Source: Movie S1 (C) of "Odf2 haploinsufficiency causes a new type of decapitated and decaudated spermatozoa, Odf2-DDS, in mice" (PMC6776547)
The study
Odf2 is a cytoskeletal protein of the outer dense fibres, which surround the axoneme in the sperm tail. The authors made mice with exons 6 and 7 of one Odf2 copy deleted (Odf2+/-) and compared their sperm with wild-type (Odf2+/+) sperm in structure, protein content and movement.

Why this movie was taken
It is one of four recordings of sperm movement, two genotypes each at low (x20 objective) and higher (x40) magnification. This one is Odf2+/- at low magnification; the wild type is in separate files. It is a single field in transmitted light, with no fluorescent marker, so colours and bright edges are optical and report no molecule. The sperm are in a drop of culture medium; elsewhere in the paper they come from the cauda epididymis and are put in TYH medium, but this is not restated for the movie. The methods give 30 frames per second for 15 s; this file has 151 frames, so its frame interval is uncertain. No clock or scale bar is visible.

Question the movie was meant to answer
What do Odf2+/- sperm look like in the drop, and what movement, if any, do they show?

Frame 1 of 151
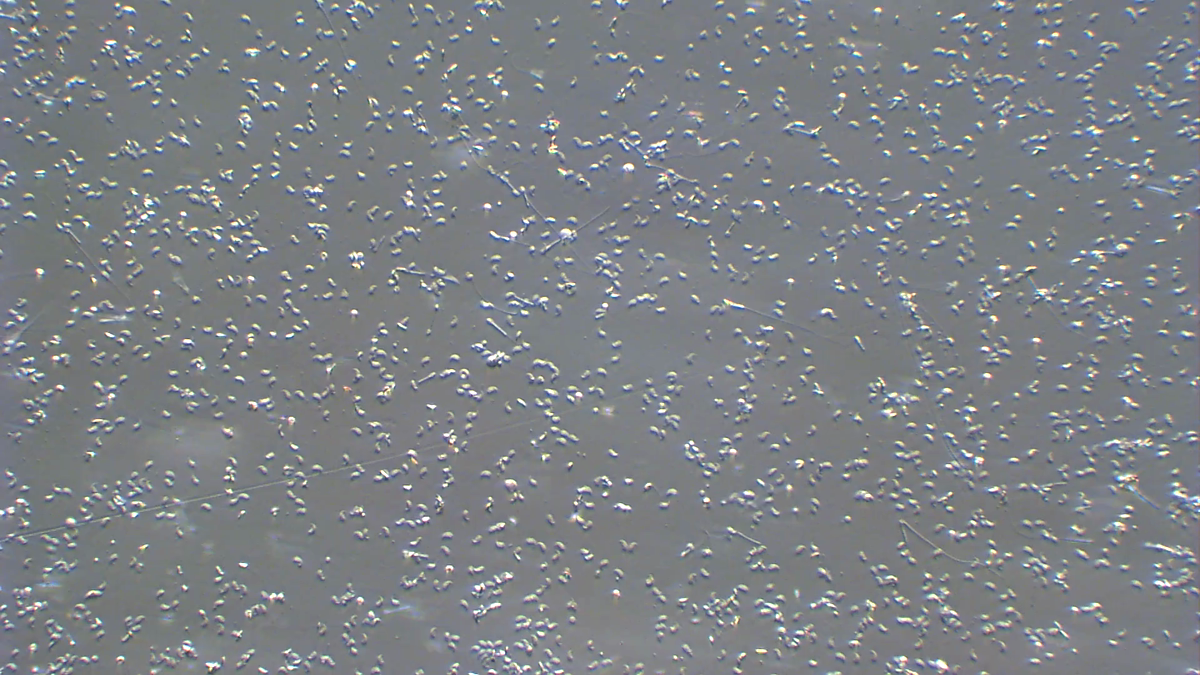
These are sperm from Odf2+/- mice, and most appear here as heads with no visible tail. A mouse sperm normally joins a hooked head, carrying the condensed nucleus and acrosome, to a tail of roughly 100 µm through the connecting piece at the neck. Along the tail, dynein slides the axoneme's microtubules to bend it. Outer dense fibres, which contain Odf2, stiffen the midpiece and principal piece and run up to the neck, and mitochondria sheathe the midpiece. Carrying the nucleus anywhere needs this whole chain intact, and the movie asks how it fares with one Odf2 copy disrupted.

More than a thousand small crescents, the size and shape expected of hooked heads, lie singly or in loose clusters. A few long, thin filaments, some thicker at one end, are probably tails, and short rods may be midpieces whose thinner principal piece is hard to see. Because some tails do show in this optical contrast, their absence beside so many heads suggests separation at or near the neck, although thin or out-of-focus tails could be missed; a later review reports neck-midpiece breakage in sperm of Odf2 heterozygotes (PMC9499666). The very long straight line is too long for a mouse sperm tail. One frame cannot show movement, but heads without tails would have no motor to swim with. Whether separation occurred in the animal or during handling remains open.

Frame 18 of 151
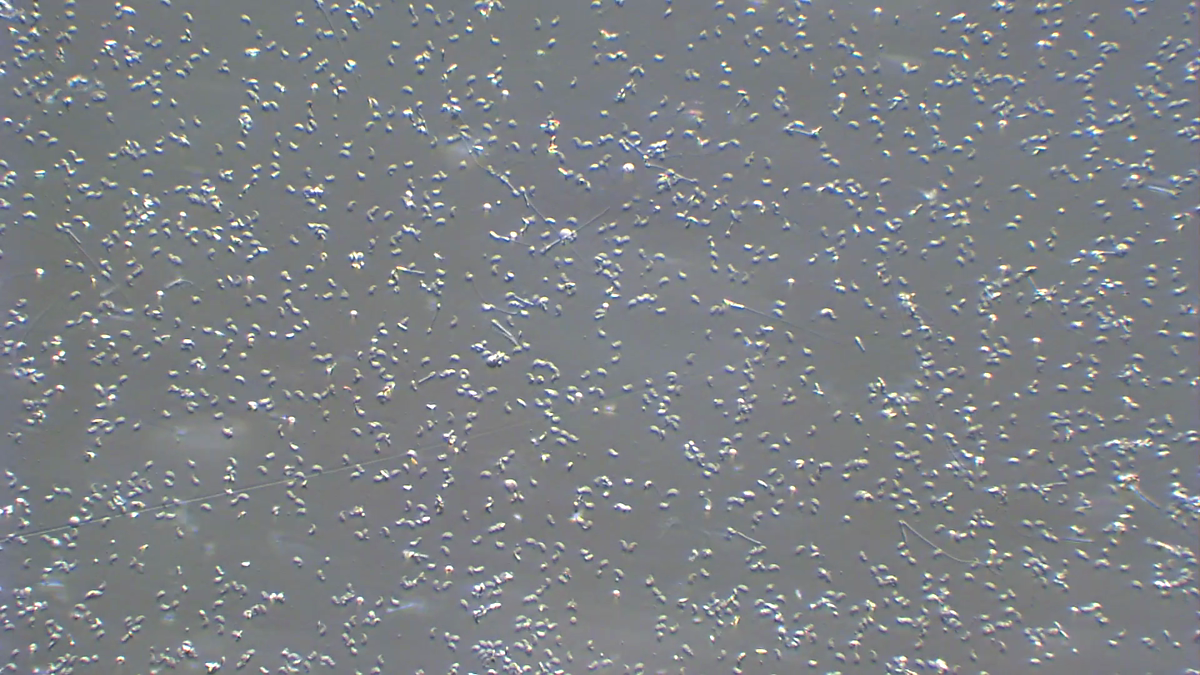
Several tails are already swimming through the medium, while almost every head stays where it was. Near the field's centre, one slim tail bends one way and then the other and advances about seven head lengths by frame 18, sliding close past a still tail. Another, below it, covers a similar distance in a different direction. A current would carry both the same way and should displace loose heads too, though heads stuck to the glass would resist it. The tails are therefore probably driven by dynein, which uses ATP to slide the axoneme's microtubules.

Other tails move without clear headway. In the left part of the field, a short, blurred rod swings through several orientations and is curved by frame 18, while a second one just below and to its left shifts and tilts among motionless heads.

I cannot see a head on any moving piece. In other work, headless mouse sperm tails swim energetically (PMC2763286), so loss of the head need not stop the motor. At least some of the rods I called possible midpieces are therefore probably the in-focus stretches of longer, living tails. Other filaments, including one bent into a hook, stay still. With the frame interval uncertain, no beat frequency can be given.

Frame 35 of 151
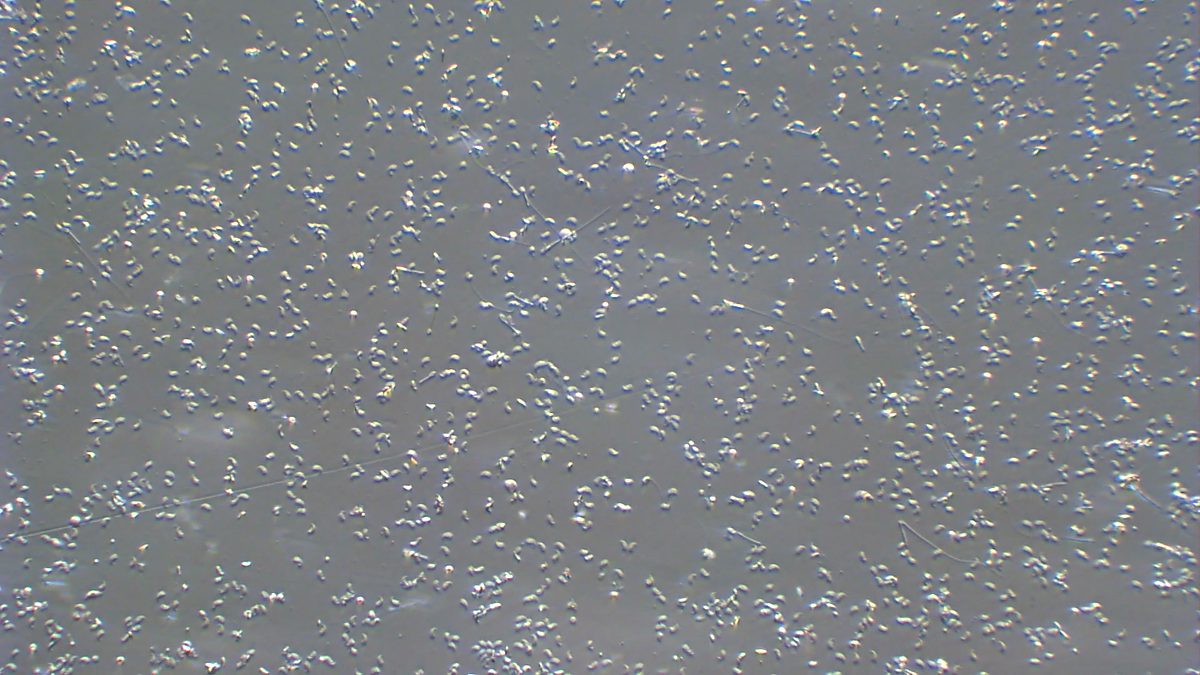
Separated tails continue to swim along their own paths, while the heads stay put. The central swimmer advances about seven to eight head lengths past clusters of heads by frame 35, its front bending to alternate sides. Below it, the second swimmer sharpens into a short rod by frame 24, then tilts and shifts several head lengths on a different heading. At least two more tails make slower headway on the right side. Their different headings argue against a slow current, and their changing curvature fits beating axonemes.

The visible rods are about two to three heads long, close to the roughly 20 µm of a mouse midpiece. The mitochondrial sheath makes the midpiece the tail's thickest part, so the thinner principal piece may be attached but mostly unseen. No head is clearly visible on any of them.

Near the field's centre, the still tail beside a head cluster shifts by about a head length after frame 26, just as the swimmer passes and leaves it behind. It was probably nudged by the swimmer, although a twitch of its own is possible. The hooked filament remains still.

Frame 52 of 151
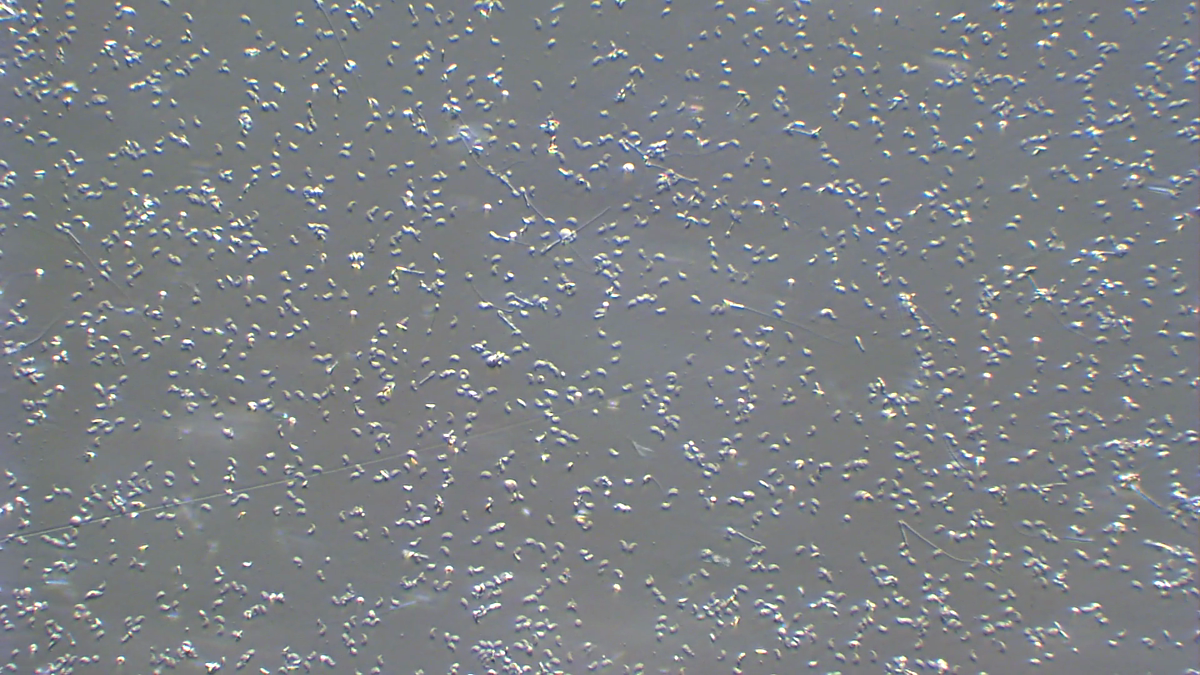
Several tails keep making headway, others beat in place, and nearly all the heads keep their positions. The central swimmer covers about eight more head lengths, and the one below it continues toward the edge of the field. Two on the right advance about four to five head lengths each. In the left part of the field, a short rod sharpens by frame 41, changes angle by frame 43 and shows again further on by frame 50. It is probably the tail that had been tilting there earlier, now travelling in and out of focus.

At the left edge, a long tail that was only a faint trace becomes a clear, bowed filament by about frame 43, its thick end sweeping sideways, and stays curved to frame 52. I cannot make out an attached head. Bending without travel suggests that this tail is held, perhaps to the glass, although its dynein works.

The tail beside the central head cluster does not swing back; it stays at its new position and angle. That fits a passive displacement better than beating. The hooked filament also remains still, perhaps stuck or no longer motile. Dynein is therefore probably active in a minority of the tails I can see, and in several of them it drives real travel.

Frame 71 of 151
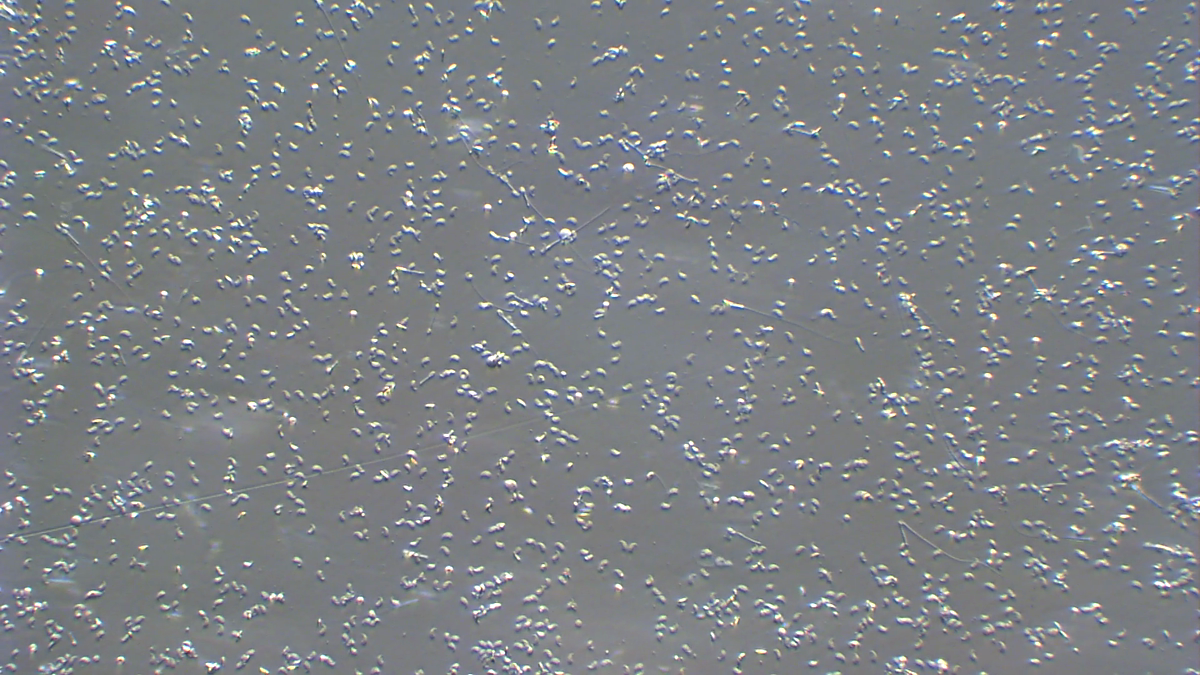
Swimming tails and tails beating in place are now both clear. The central swimmer moves about seven head lengths between frames 52 and 71, and its thick front curves first one way and then the other while a thinner part trails behind. The midpiece therefore leads, as in an intact sperm, but I see no head in front of it. Two tails on the right also keep advancing among heads that hold still.

The bowed tail at the left edge gives good evidence of active bending on the spot. Its thick end swings away after about frame 55, returns near frame 65, swings back and by frame 71 lies at a steeper angle. Repeated swings in one place fit dynein-driven bending better than a passing current.

To its right, the short rod seen turning earlier pivots steadily from frame 58 to 68, and at frame 66 it is curved as it was at frame 18. A tail that turns on the spot and regains the same bend is probably beating while held or circling.

Near the upper left, a blur at frame 68 lengthens into a rod by frame 71; it is probably the tail that had been travelling through the left part of the field. The hooked filament is unchanged.

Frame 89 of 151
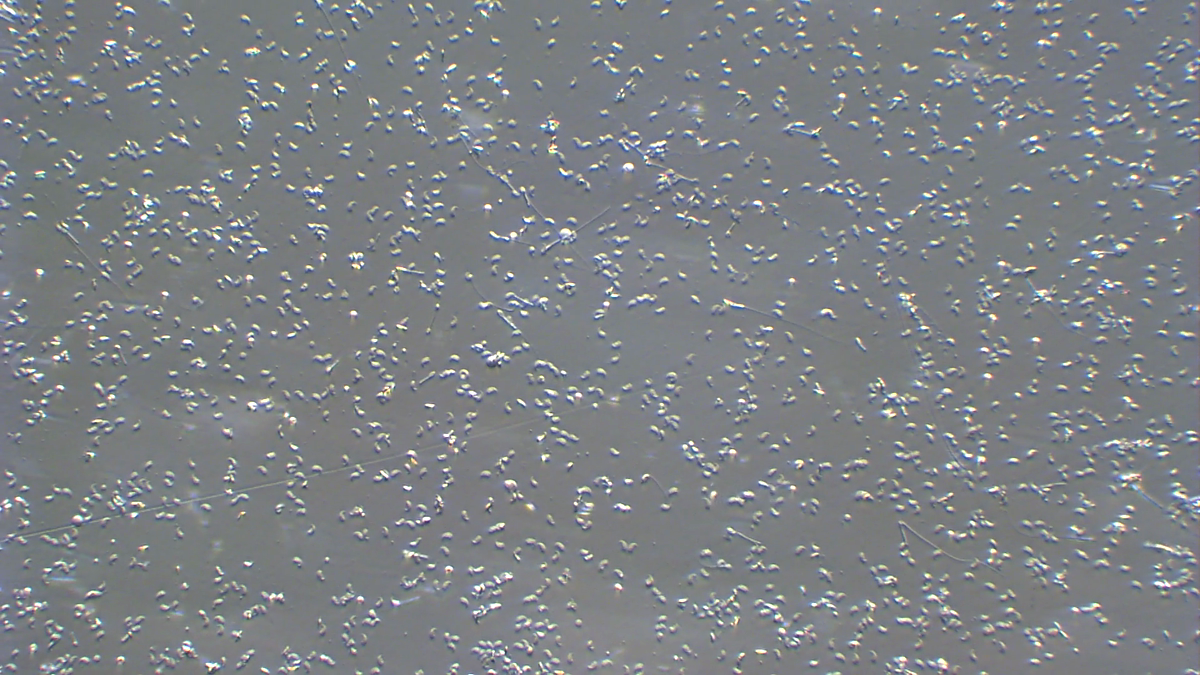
One detached tail now shows bending and travel together. Near the upper left, the rod that had come into focus lengthens into a shallow double curve by frame 74, lies a few head lengths further on and is tilted the other way by about frame 83, then fades near the edge of the field. The heads it touched stay put, so they were only neighbours. Tumbling would not readily give a stiff midpiece a double curve, so dynein-driven swimming is likelier.

The same behaviour continues elsewhere. The central swimmer advances about six head lengths, brushing past heads without moving them, and two tails on the right gain a few head lengths each. Swimming is therefore not confined to one unusual tail, although such tails are far outnumbered by loose heads.

The tail at the left edge swings again, returning at a shallower angle around frames 80 to 86, and is blurred at frame 89. This repeated, local reorientation still fits an axoneme that beats while held in place.

Near it, a tail with a thicker end tapering into a thin filament stays straight and fixed. It looks like midpiece plus principal piece, so having both does not guarantee beating; sticking to the glass or loss of ATP could explain its stillness.

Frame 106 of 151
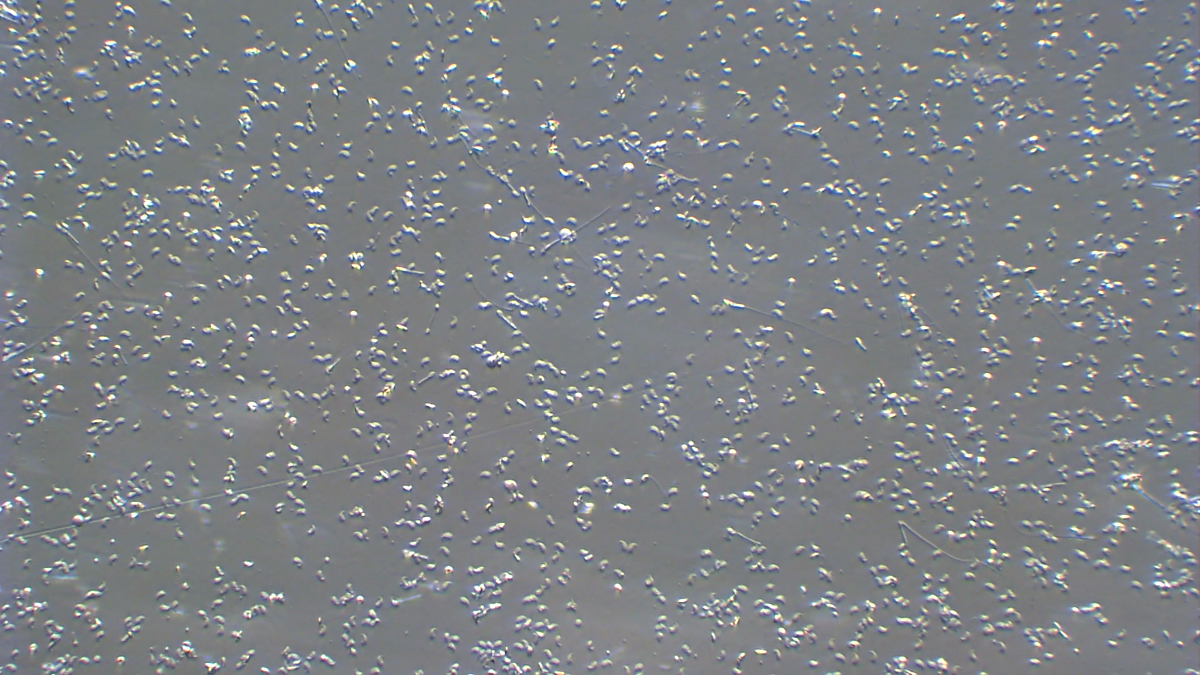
Tails continue both to travel and to beat in place. The central swimmer threads between heads, is partly hidden among them around frames 94 to 102, and emerges by frame 103 as a clear short rod, about six head lengths further on than at frame 89. On the right, another tail, followed since early in the movie, swims out of the field by about frame 100, and a second is still working its way upward. None pushes or carries a head.

The tail at the left edge swings more than once in this interval. Its thick end kicks to one side by frame 98, sweeps back by about frame 103, and by frame 106 the tail is a long, nearly straight filament. The heads around it have not moved. A bend that forms and reverses favours an axoneme that beats but is held in place over rocking of an inactive tail.

Other tails keep the same position and shape throughout, including a straight one crossing a head cluster on the right and the hooked filament. They may be stuck, out of ATP or dead, and their stillness cannot be assigned to reduced Odf2 from this movie alone. I see no sperm with a clearly attached head swimming across the field.

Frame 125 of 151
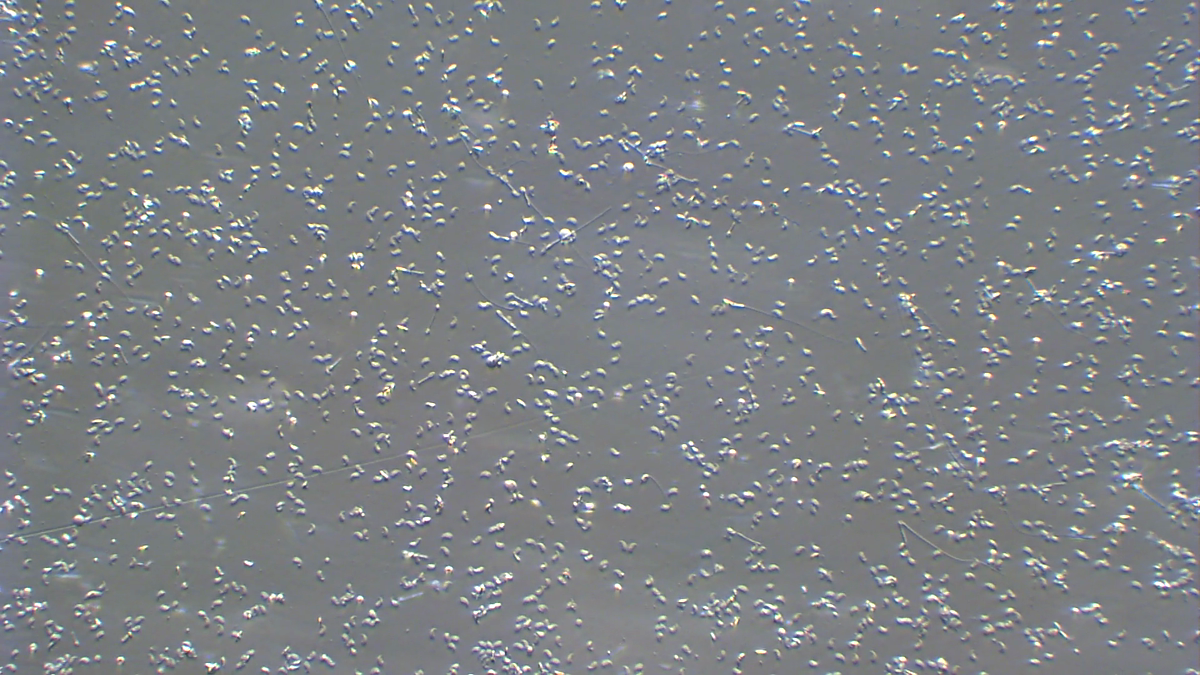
The tail that has been swimming across the field since the first frames is still travelling, now on the right side. It lies as a bright streak beside a row of heads around frame 112, is a shallow curve a little further on by frame 115, and is a curved filament by frame 125. Between frames 106 and 125 it covers about eight to nine head lengths while neighbouring heads stay put.

Its bends alternate from side to side along a smooth path, with the thick part in front. A beating axoneme explains this, since the stiff outer dense fibres and mitochondrial sheath should resist passive bending and a drifting fragment would not alternate its curve so regularly. I see no attached head in any clear view, so this is probably a separated tail whose dynein still has ATP. It can travel far, but with nothing attached it cannot deliver a nucleus.

The left-edge tail swings again: its thick end is low and blurred around frame 112 and is back as a bright rod by about frame 118. The short rod in the left part of the field is also still turning on the spot, curved at frame 118 much as it was at frame 66. The hooked filament and other still tails have not changed.

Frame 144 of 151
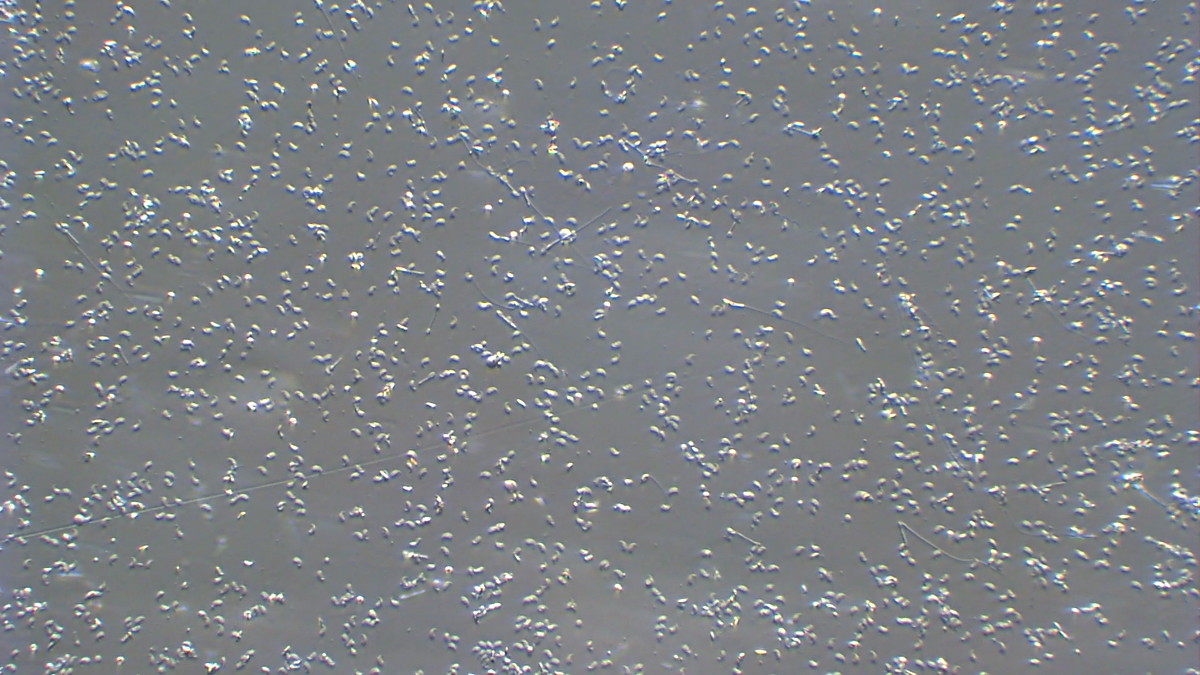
Separated tails are still swimming, and two on the right side now move in nearly opposite directions. The long-distance swimmer crosses behind a still filament, sharpens into a short curved rod around frame 138 and reaches about eight head lengths beyond its frame-125 position by frame 144. Above it, another tail has entered from the edge of the field and travels the other way, wriggling past single heads to lie beside a head row by frame 144. No common current could carry the two in opposite directions past heads that stay put, so each is probably propelled by its own dynein.

Neither shows a clear head at its leading end, although a head tilted out of focus could be missed. The tail at the left edge has swung so that it is hardly visible by frame 144. The hooked filament and other fixed tails have not changed. Motility is therefore limited to a minority of the visible tails, but it includes sustained travel, and there is still no swimming by a clearly intact sperm.

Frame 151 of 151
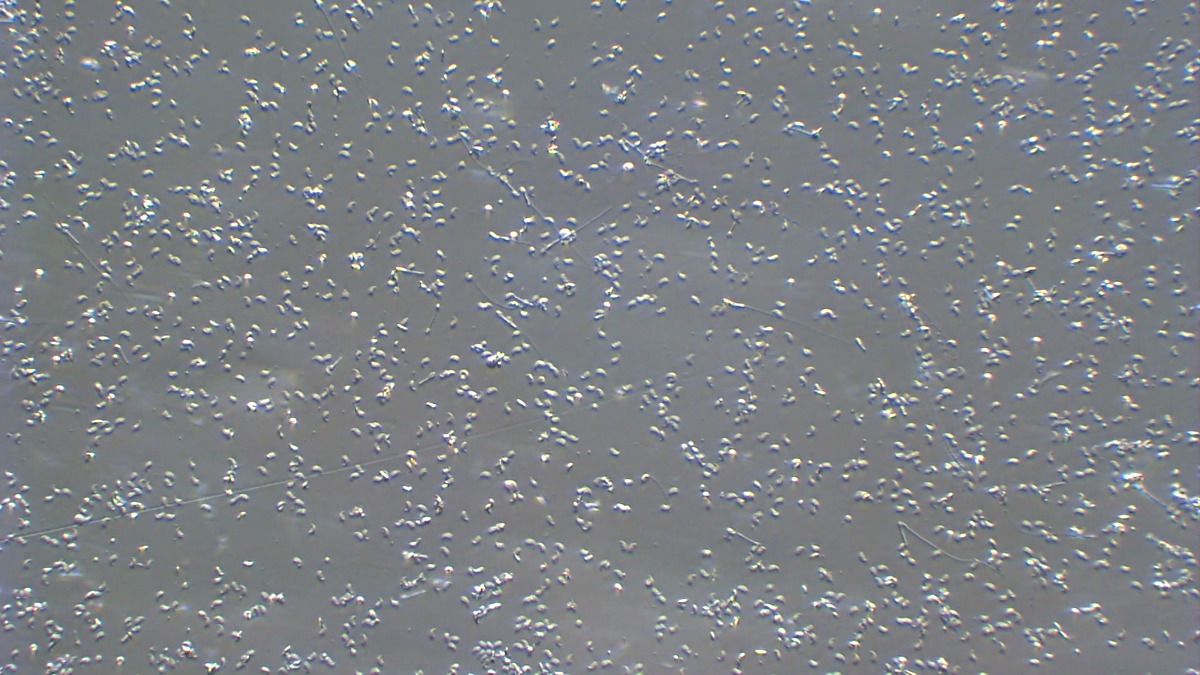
Two separated tails on the right are still swimming as the recording ends. The long-distance swimmer is a short curve by frame 149, is straighter and longer by frame 150 and lies at a new angle by frame 151, about four head lengths beyond its frame-144 position. A curve that straightens as the tail advances fits dynein-driven bending better than rolling. The tail above it, heading the other way, has passed the head row and is still faintly visible beyond it.

The heads, hooked filament and other fixed tails have not moved. Over the whole movie the long-distance swimmer has travelled roughly six times the length of a still tail, and at least six others have made clear headway, each without a clearly visible head. These Odf2+/- sperm therefore appear mostly as heads without visible tails, with a few detached tails swimming or beating in place and no clearly intact sperm swimming. In these tails the motor works; what is missing is the link to the head, so no nucleus is carried. Whether reduced Odf2 weakens that junction needs the wild-type comparison.

